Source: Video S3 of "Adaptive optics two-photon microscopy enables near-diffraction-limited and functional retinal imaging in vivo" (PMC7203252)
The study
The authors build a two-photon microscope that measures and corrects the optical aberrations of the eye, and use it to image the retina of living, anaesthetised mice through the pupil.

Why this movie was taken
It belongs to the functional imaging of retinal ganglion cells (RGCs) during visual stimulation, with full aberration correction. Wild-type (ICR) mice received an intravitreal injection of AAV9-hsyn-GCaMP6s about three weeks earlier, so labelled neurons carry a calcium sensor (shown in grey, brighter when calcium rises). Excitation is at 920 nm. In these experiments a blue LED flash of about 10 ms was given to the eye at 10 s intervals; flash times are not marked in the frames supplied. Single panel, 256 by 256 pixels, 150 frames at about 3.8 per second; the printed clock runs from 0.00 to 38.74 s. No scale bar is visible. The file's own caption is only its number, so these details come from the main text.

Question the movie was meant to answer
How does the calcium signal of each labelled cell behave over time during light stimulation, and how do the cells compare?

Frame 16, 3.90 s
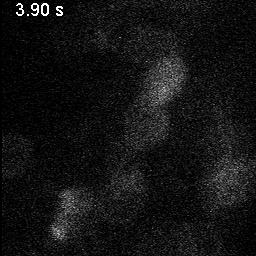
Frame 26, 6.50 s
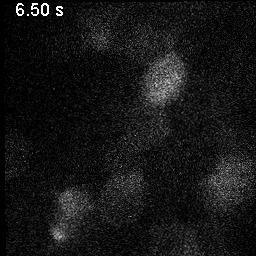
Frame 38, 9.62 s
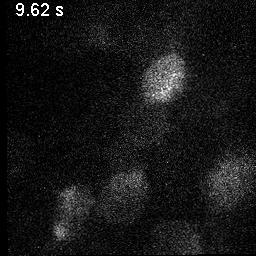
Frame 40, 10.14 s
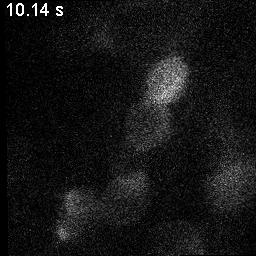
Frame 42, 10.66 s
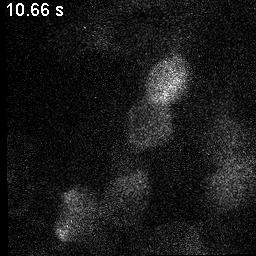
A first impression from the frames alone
A nearly invisible soma appears about 3 s after the fast cells on all four cycles. Seen: it is almost absent at the flash, half-way up at 3.1 to 3.4 s, fullest at 4 to 5.5 s and then fades. Known: ON delayed ganglion cells resume firing after about 0.5 s, so they are too fast. Inference: release from long inhibition, or an OFF-like response as photoreceptors recover from the flash. It rises while the suppressed neurons are near their low point, so a suppressed neuron that is an inhibitory displaced amacrine cell could be gating it.

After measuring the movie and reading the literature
Some retinal cells answer a flash seconds late
In living mouse retina, one faint cell starts to brighten about 1.5-2 s after a brief blue flash and peaks at about 4-5 s on all four flashes filmed, and two cells in a second movie of the same paper do much the same on all nine flashes; the cause is untested.

Cause cannot be settled here: flash energy was not varied, inhibition was not blocked, cells were not typed and no volume was recorded. One test of my preferred cause, a shared recovery clock, came out against it: the two late cells of Video S2 do not vary together from flash to flash.

What is seen is firm. At the left margin of Video S3 a soma is faint at the flash, flat for about 1.5 s, climbs to a plateau at about 4-5 s and fades before the next flash, on 4 of 4 cycles. Flash times come from images repeated every 39 frames, where fast cells jump; that these replace flash frames is inference. Net signal goes from about 5 to 13 grey levels, half-rise 2.4-2.7 s. It is 1 soma among 13 distinct positions. The twelve best of 1,254 windows for this shape all overlap it. It is not invisible at the flash, and its half-rise lags the fast cells by about 2 s, not 3.

Movement is unlikely. The outline is fixed, lateral shift does not follow the signal, and no single other cell's trace explains more than 37% of it. Axial movement remains formally open.

It repeats. In S2 two clean interior somas stay flat for about 1 s, then rise, half-rise 1.6-2.1 s, on 9 of 9 cycles. Three further automatic hits there are weak or at edges of bright cells. In S1 one featured cell has an early bump and a larger late rise on 4 of 4 cycles, with poorly fixed onset.

I prefer an OFF-like or rebound response as photoreceptors leave saturation, at about 50%. The flash is strong, rod saturation lasts longer after stronger flashes, and some suppressed cells turn upward near the late onset in both S2 and S3. Against it are three S3 suppressed cells that turn only at 2.7-3.5 s and the negative clock test. The first reader's idea, gating by suppressed inhibitory neurons, gains a little: 2 of 6 pairs in S2 covary, one surviving correction. Common input would do the same, so I leave the interpretation undecided.

The paper says only that dynamics are diverse, and plots two other cells of S3 (Fig. 2f). Fig. 2c plots a similarly late rise in dendrites of the S1 cell without comment in the text found. Published latencies that I opened are 45-300 ms under weaker light. What is left as new is a measured late onset in three somas, probably with an ordinary cause. Varying flash energy would decide.

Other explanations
1) Release from inhibition by suppressed neurons (first reader): about 27%. For: in S3 three suppressed cells are still falling when the late cell starts. In S2, timing of late half-rise and suppressed minimum correlate over nine cycles in 2 of 6 pairs (rho 0.73, p 0.025; rho 0.87, p 0.0025; also without the first cycle); only the second survives correction for six tests. Against: 4 of 6 pairs show nothing, including one negative; a common input would give the same; nothing shows that the suppressed cells are inhibitory or connected, and slow GCaMP6s decay blurs order.
2) Other slow excitation: ON-delayed type, network or melanopsin: about 15%. For: the S1 cell has an early bump before its late rise. Against: PMC6806000 latencies are 45-300 ms, though under weaker light; a melanopsin response would be expected to outlast 10 s (established knowledge).
3) Flash-locked axial movement: about 5%. Against: fixed outline, lower-left cell flat from 3 to 10 s, low R2 from any single other cell, interior S2 cells alike. Against my rejection: no volume recording exists, so not formally excluded.
4) Background dip or neighbour spill: about 3%. Background changes by 2-3 levels against 8, and the hump has a soma outline.

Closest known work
Nearest opened: the source, PMC7203252, Fig. 2c: late dendritic rise in the S1 cell, plotted, unremarked. Left as new: a late soma in S3 and two in S2, with measured onsets.
PMC7014685 (opened): bright-flash recovery of mouse rods; timing only, no ganglion cells.
PMC6806000 (opened): RGC latencies 45-300 ms to 0.5 s flashes of 977 Rh*/rod/s; same measure, far weaker light, delays about ten times shorter.
PMC5177742 (opened): mouse OFF RGCs and ON-crossover input with light steps; no seconds-long delay in the passages read.
PMC5703729 (opened, abstract and opening): rods recovering from saturation in steady light.
PMC10089658 (opened): in vivo AO two-photon imaging of rd1 RGC hyperactivity; no flash-evoked late cells in the passages read.
PMC4724341 (mouse RGC types) not available. From memory, untested: ON-delayed RGCs and delayed OFF responses at changing light levels; either could make this already known.

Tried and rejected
Noise correlation of repeated frames with neighbours: none, so their origin stays inferred. Outline test fails before 2.9 s because the cell is too dim. Shared clock from covariation of the two S2 late cells: came out negative. Automatic counting over-calls: 3 of 5 late hits in S2 are weak or at edges of bright cells, and S1 hits include processes of one cell; the rule also called one S2 cell suppressed with a late rise on only 1/9 cycles. System-AO panel of S2 shows blurred humps mixed with neighbours. S1 second-rise onset is poorly fixed (1.32 s, 95% 1.08-2.56). Cycle-by-cycle coupling in S3 not tried: four cycles are too few.

